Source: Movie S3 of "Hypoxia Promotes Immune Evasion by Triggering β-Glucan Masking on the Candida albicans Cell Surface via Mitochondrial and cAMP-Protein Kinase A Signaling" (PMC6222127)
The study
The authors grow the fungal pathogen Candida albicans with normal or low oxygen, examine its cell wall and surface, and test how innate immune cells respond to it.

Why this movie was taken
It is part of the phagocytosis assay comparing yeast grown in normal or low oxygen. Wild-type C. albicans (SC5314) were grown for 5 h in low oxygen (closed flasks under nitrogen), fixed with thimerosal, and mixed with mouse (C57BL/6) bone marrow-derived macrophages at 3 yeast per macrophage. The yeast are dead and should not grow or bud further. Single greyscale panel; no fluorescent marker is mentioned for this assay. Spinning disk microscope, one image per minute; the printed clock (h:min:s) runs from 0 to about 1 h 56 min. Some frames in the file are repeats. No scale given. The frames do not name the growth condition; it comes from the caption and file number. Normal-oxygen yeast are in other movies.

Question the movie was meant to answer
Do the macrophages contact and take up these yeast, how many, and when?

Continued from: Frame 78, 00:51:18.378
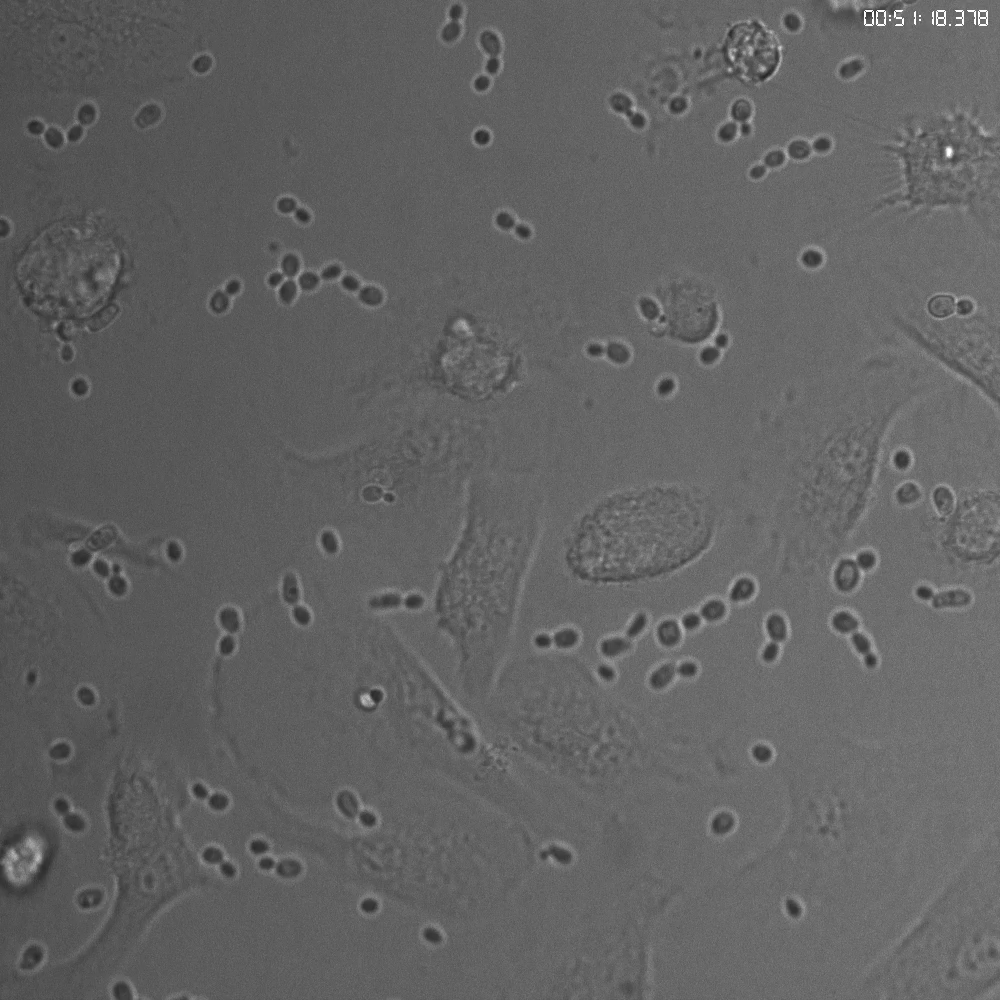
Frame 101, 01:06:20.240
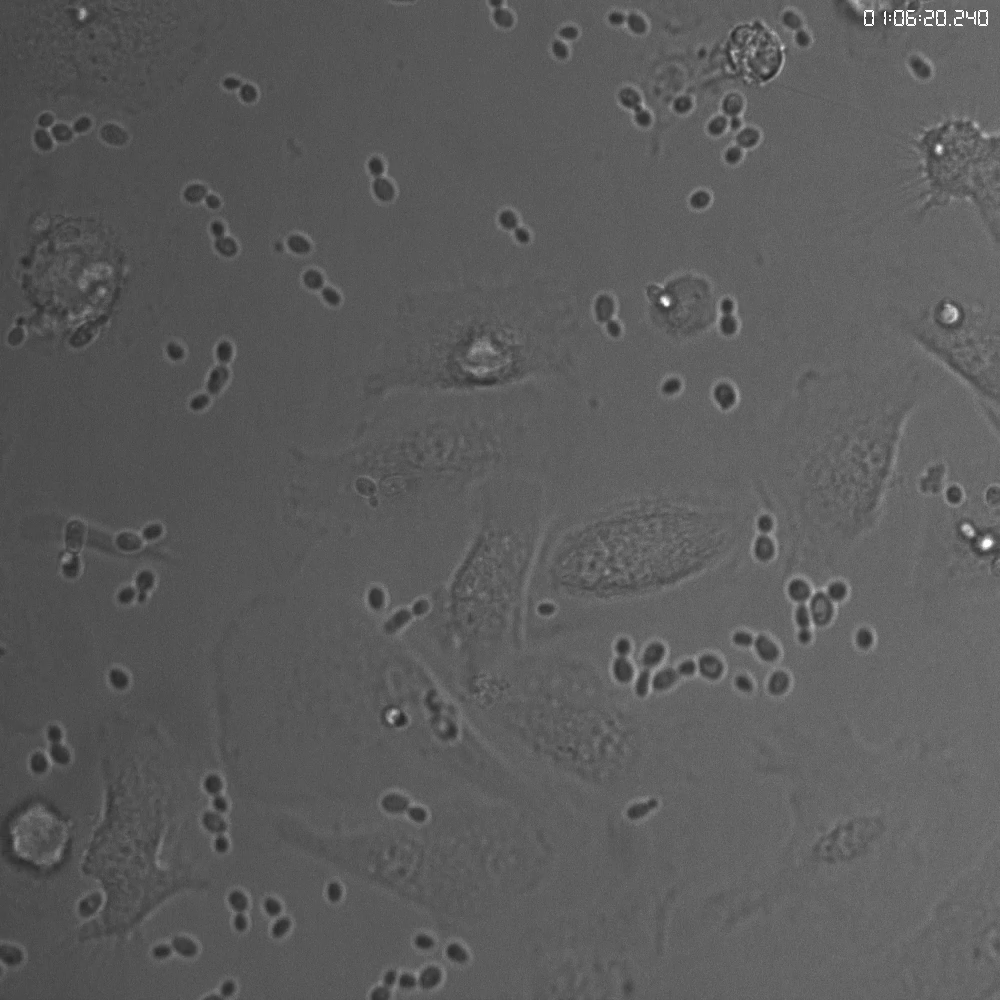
The macrophages are accumulating bound cargo gradually, but most of it rides on their surfaces. At the right border, a budded yeast lies over a macrophage's margin from about 0:59 and looks like one bright body when turned on end; it may be in a cup or lying on top. The far-right macrophage flattens after rounding up, and its edge-held pair now overlies it as two bright bodies that persist for about six minutes, which fits yeast lifted onto its upper surface. The rounded macrophage's bright body is one member of the pair it has held since the first minutes, now swung over its inner margin; a second pair that came to lie beside it stays outside.

The lower-central macrophage keeps its older cluster. The smaller pair on its lamella edges closer to that cluster but still tumbles between bright and pale, more like surface transport than a sealed phagosome. Another pair has stayed at the upper tip of the same cell since about 0:51.

The thin macrophage retains its first group, and another pair now touches its process. The yeast beside the far-left cell is dark-walled again, so its earlier pallor was not lasting coverage by membrane. Most Candida remain free.

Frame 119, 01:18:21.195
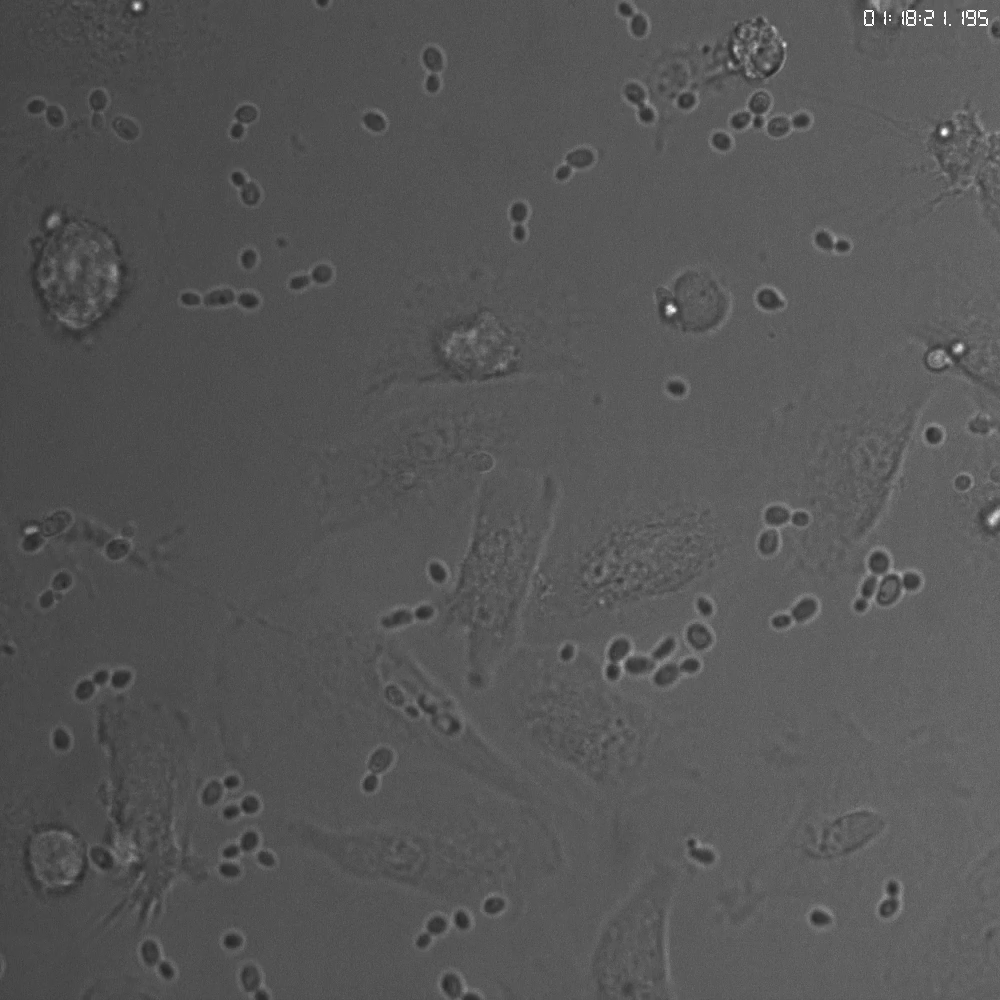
The lower-central macrophage brings its second cargo beside the first. The small mother-bud pair that had tumbled across its lamella reaches the older cluster by about 1:11 and lies in line with it from about 1:13. The mother is still ringed and shifts a little, so the pair is probably bound on the surface rather than sealed inside. Dead Candida cannot travel or align themselves; retrograde actin flow beneath the membrane would carry them this way while the broad lamella stays spread.

Elsewhere, tethering persists without engulfment. The rounded macrophage keeps its long-held pair, whose bright and pale members at one point both lie over the cell body and then return to the edge, while the second pair that had lain beside it has left. The yeast at the right-border macrophage is a mother-bud pair that keeps tumbling along the margin, so it is bound but not engulfed.

The far-left macrophage stays rounded and no longer shows its edge-held yeast, whose fate is unclear. The lower-left cell retracts, leaving spiky fibres, and another macrophage crawls in from the lower border.

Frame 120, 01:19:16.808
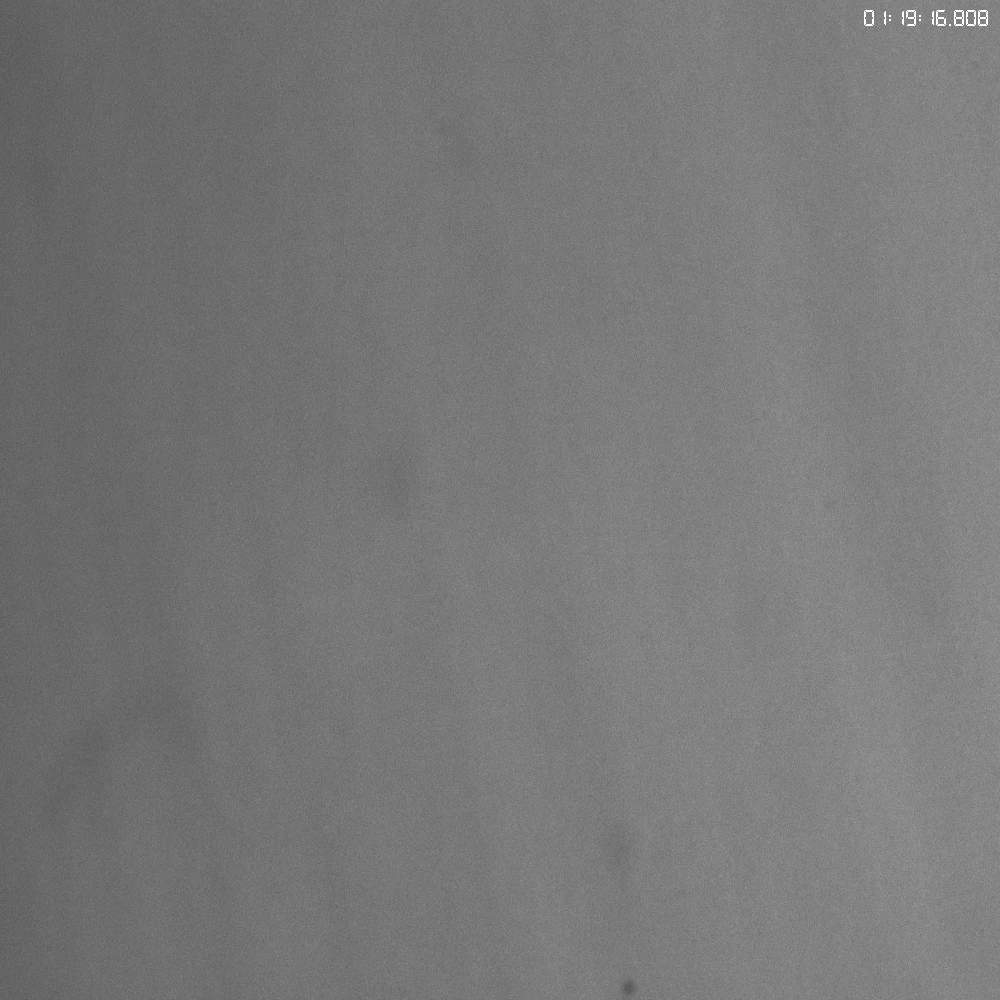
The macrophages and yeast cannot be assessed at this minute, because the whole cell layer has dropped out of focus again. Every macrophage, bound yeast and free yeast vanishes together within 56 seconds, leaving only vague shadows. Engulfment, detachment or death would strike cells separately and leave bodies behind. After the similar loss at about 50 minutes, the cells and their cargo reappeared in place, so the macrophages are probably still crawling and holding yeast unseen.

No uptake or release can be scored here. When focus returns, the useful test is whether the lower-central macrophage still holds its older dark cluster and the ringed pair lined up beside it: a pair that has changed from ringed to dark and fixed would suggest it had been drawn inside, whereas one that still tumbles would not. The rounded macrophage's bright body needs more caution, since its brightness depends on focus and tilt.

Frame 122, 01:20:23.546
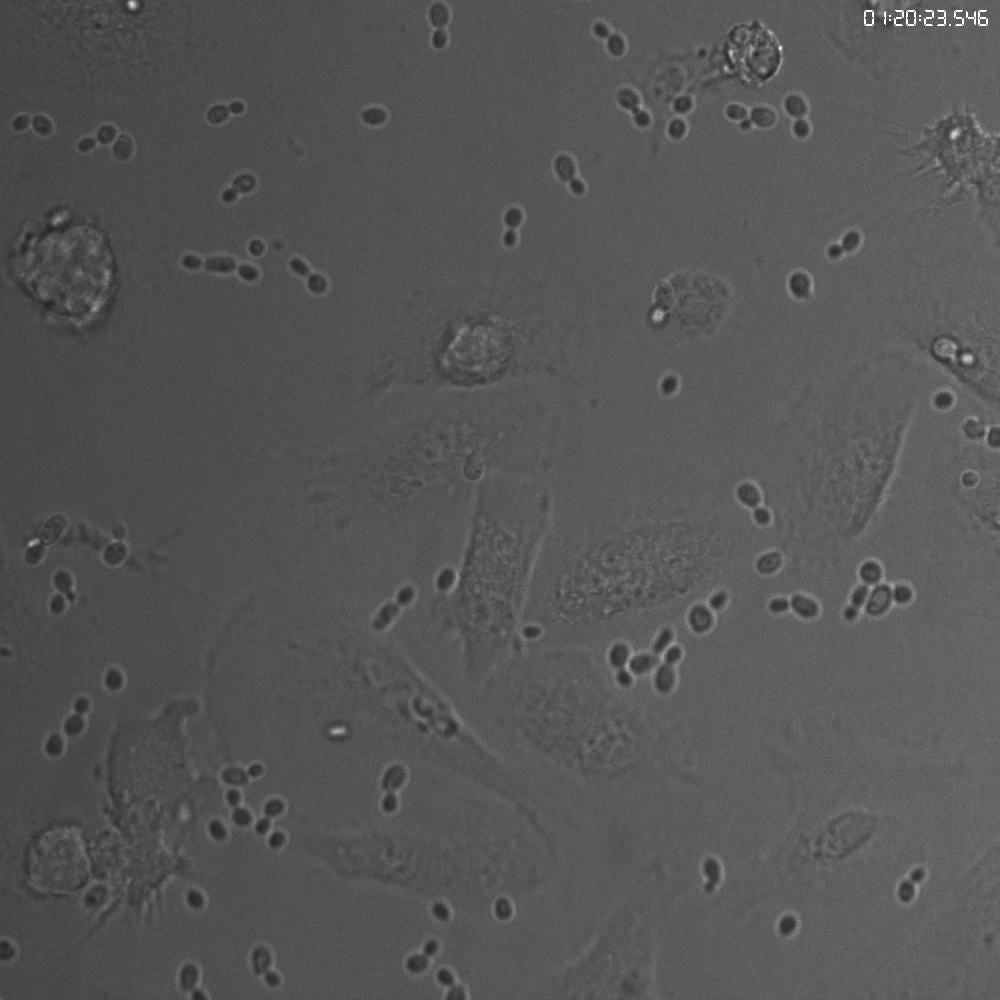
The lower-central macrophage has probably just drawn in its second cargo. At 1:18 the mother-bud pair beside the older cluster was ringed and distinct; two minutes later two dark bodies lie in its place, closer against the cluster and without the bright rim that free yeast still show. The first cluster made the same change from bright to dark when it settled inside this cell. Surface tumbling ending in a fixed, dark pair fits membrane closing over it. The change fell across the out-of-focus minute, and yeast slipping beneath the cell would look similar, so phagosome closure itself is not seen.

The rounded macrophage's bright body lies beside a pale oval at the cell edge; together they are its long-held mother-bud pair, tilted, not a separate internal particle. The right-border macrophage holds a similar combination, one ringed and one bright body over its margin, while nearby free yeast stay dark. Tilting or lifting explains that contrast more simply than engulfment.

The thin macrophage still has yeast at both ends of its body. Most Candida remain free, including chains well beyond any macrophage's reach, so uptake is still limited to one or two cells.

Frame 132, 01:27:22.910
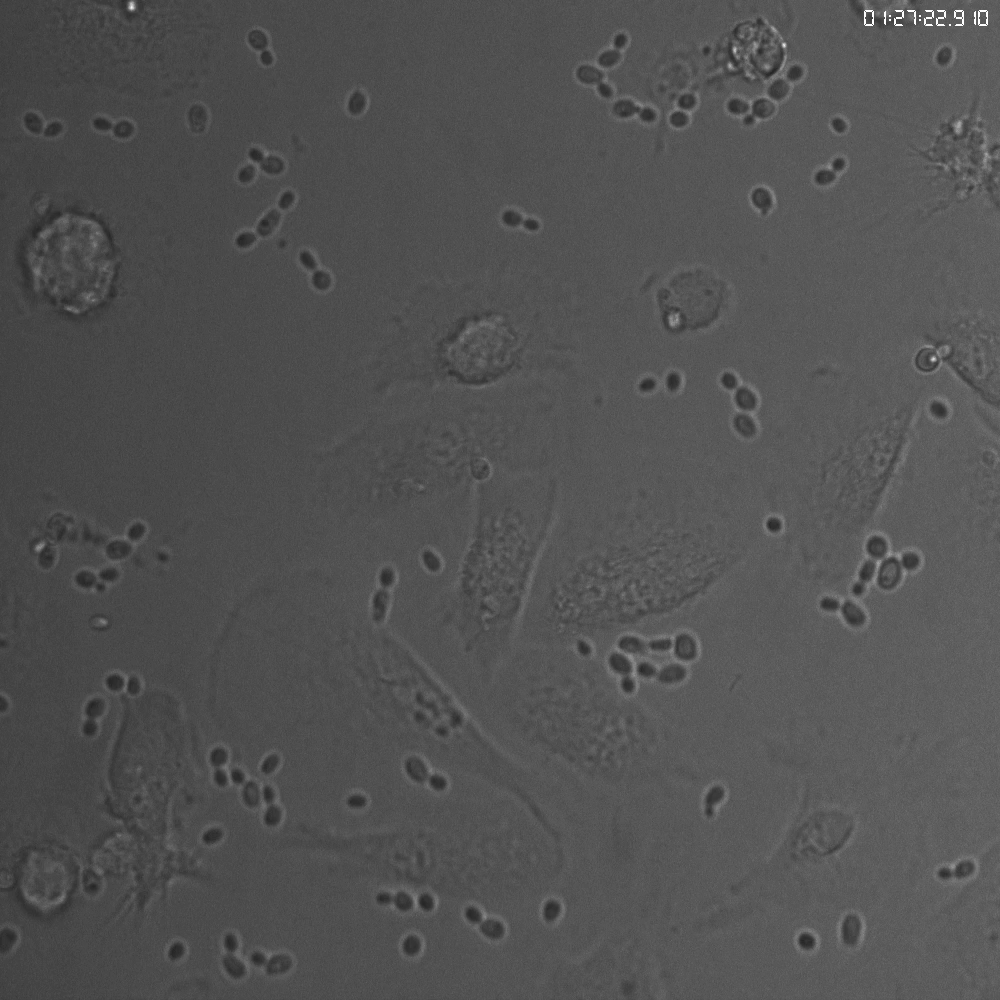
The lower-central macrophage now holds two sets of cargo side by side. About five dark bodies lie in its body, the older cluster along its straight edge and the newer pair next to it, and the newer pair has stopped tumbling for seven minutes. Staying fixed and dark while free yeast drift past supports internalisation of both.

Other macrophages still hold yeast only at the surface, and one apparent capture is exposed. The right-border macrophage's ringed and bright pair tumbles over its margin for several minutes; the larger yeast then sits just outside the cell edge, joined to a pale partner touching it. That freedom argues against a sealed phagosome, so lying within the cell outline in earlier frames did not mean uptake.

The rounded macrophage contracts for about three minutes and then spreads again, probably through cycles of actomyosin tension and actin-driven protrusion. Its bright yeast now overlaps the inner margin, which could be early engulfment or a pair rotated on top of the cell. Nearby free yeast regroup by drifting, and most Candida remain uncaptured.

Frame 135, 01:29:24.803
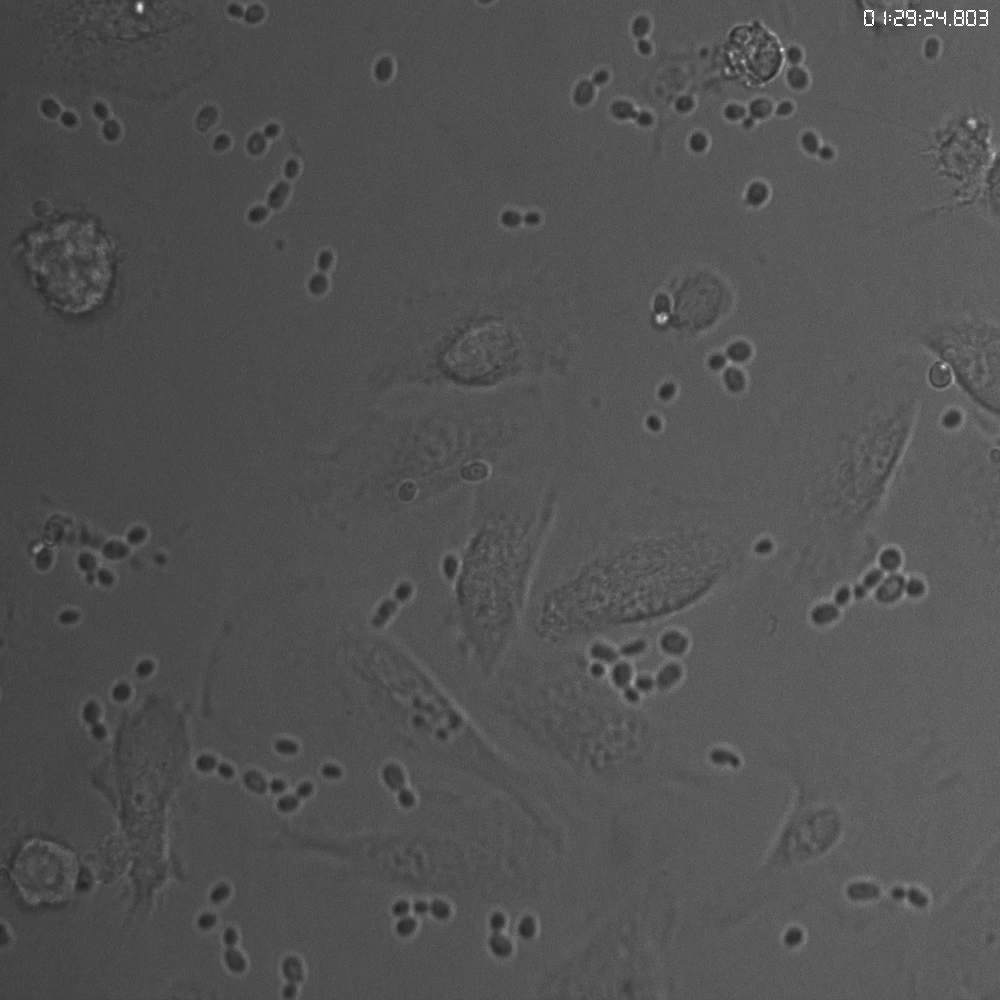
The macrophages are still holding yeast at their surfaces, and another possible uptake falls away. The rounded macrophage's pair, which I thought might be entering its inner margin, now stands clearly outside the cell body as one dark yeast and one bright partner. It had rotated over the edge, so it remains tethered. The right-border macrophage's pair also turns and slides along the margin, its smaller partner now largely hidden behind or above the larger yeast.

The budded yeast that the flat central macrophage has carried for many minutes had almost vanished from view at 1:27 and now shows a distinct wall again, with its bud hidden; a second ringed yeast stays at that cell's other end. Fading and returning within two minutes fits a held yeast tilting or moving in height, not engulfment. A drifting yeast also touches the tall central macrophage, but binding is unproven.

The lower-central macrophage keeps its group of dark yeast almost fixed, and its broad, thin lamella is still spread to one side. Cargo that neither tumbles nor drifts still favours internalisation.

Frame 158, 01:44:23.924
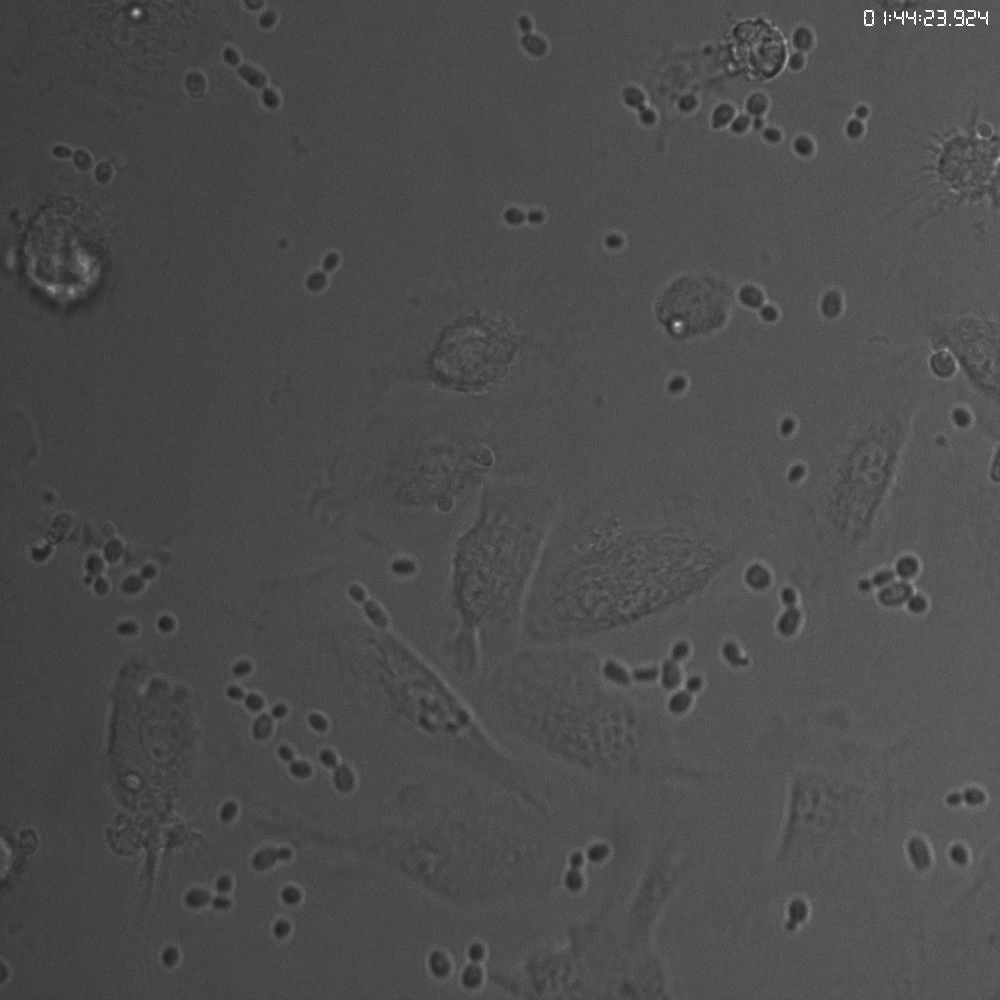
The macrophages keep remodelling and holding yeast, but they add little clear uptake. The lower-central macrophage begins to withdraw its broad lamella: the outer margin, sharp until about 1:38, has faded and moved in by 1:44. Its group of dark yeast does not follow the moving margin and stays packed in the cell body, still the strongest case for internalisation. The mother-bud pair at its upper tip, present there since about 0:51, swings into line with the cell's straight edge and stays so for several minutes. Free yeast nearby keep drifting, so this pair is tethered, but long holding has not led to engulfment.

A small yeast appears over the lower-left macrophage at about 1:34 and stays over it, flickering between bright and ringed. That looks like a yeast riding on the upper surface.

The rounded macrophage's bright yeast repeatedly crosses between the margin and the outside, so its present place inside the outline is not evidence of engulfment. The right-border macrophage also still holds its ringed yeast at its edge. The small lower-right macrophage loses its upper process and flattens, without catching yeast. The yeast that touched the tall central macrophage has left, so that contact failed.

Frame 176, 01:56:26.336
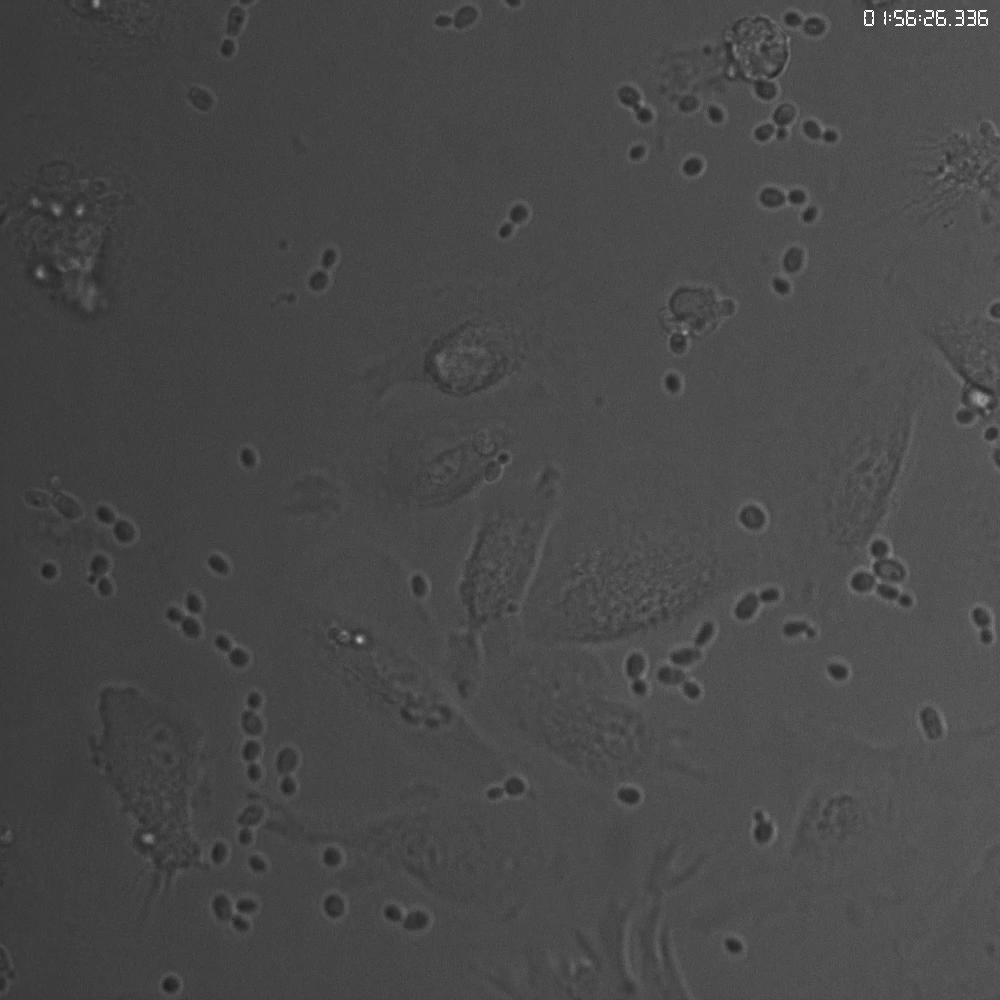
The macrophages end the movie with many contacts but few convincing captures. The lower-central cell has drawn in most of its broad lamella and spreads a new fan at its upper end, yet it keeps its group of dark yeast inside the body, so it remains the strongest case for internalisation. The pair it has long held at its upper tip swivels freely as that end remodels; two bright bodies now there are probably the same pair, tilted or partly enclosed, but it is too late to test whether they persist.

The rounded macrophage contracts into a lobed body, probably through actomyosin tension, and still has its budded pair at its edge after about 110 minutes of contact. The small yeast over the lower-left macrophage is carried toward its spiky end but stays bright, so it is probably still on the surface. The far-left macrophage spreads again, exposing several bright bodies that could be yeast or vesicles. The right-border cell holds yeast at its margin.

Most Candida remain free after nearly two hours. Here, contact and tethering far outnumber likely uptake, but whether low oxygen caused this requires counts from the normal-oxygen movies.

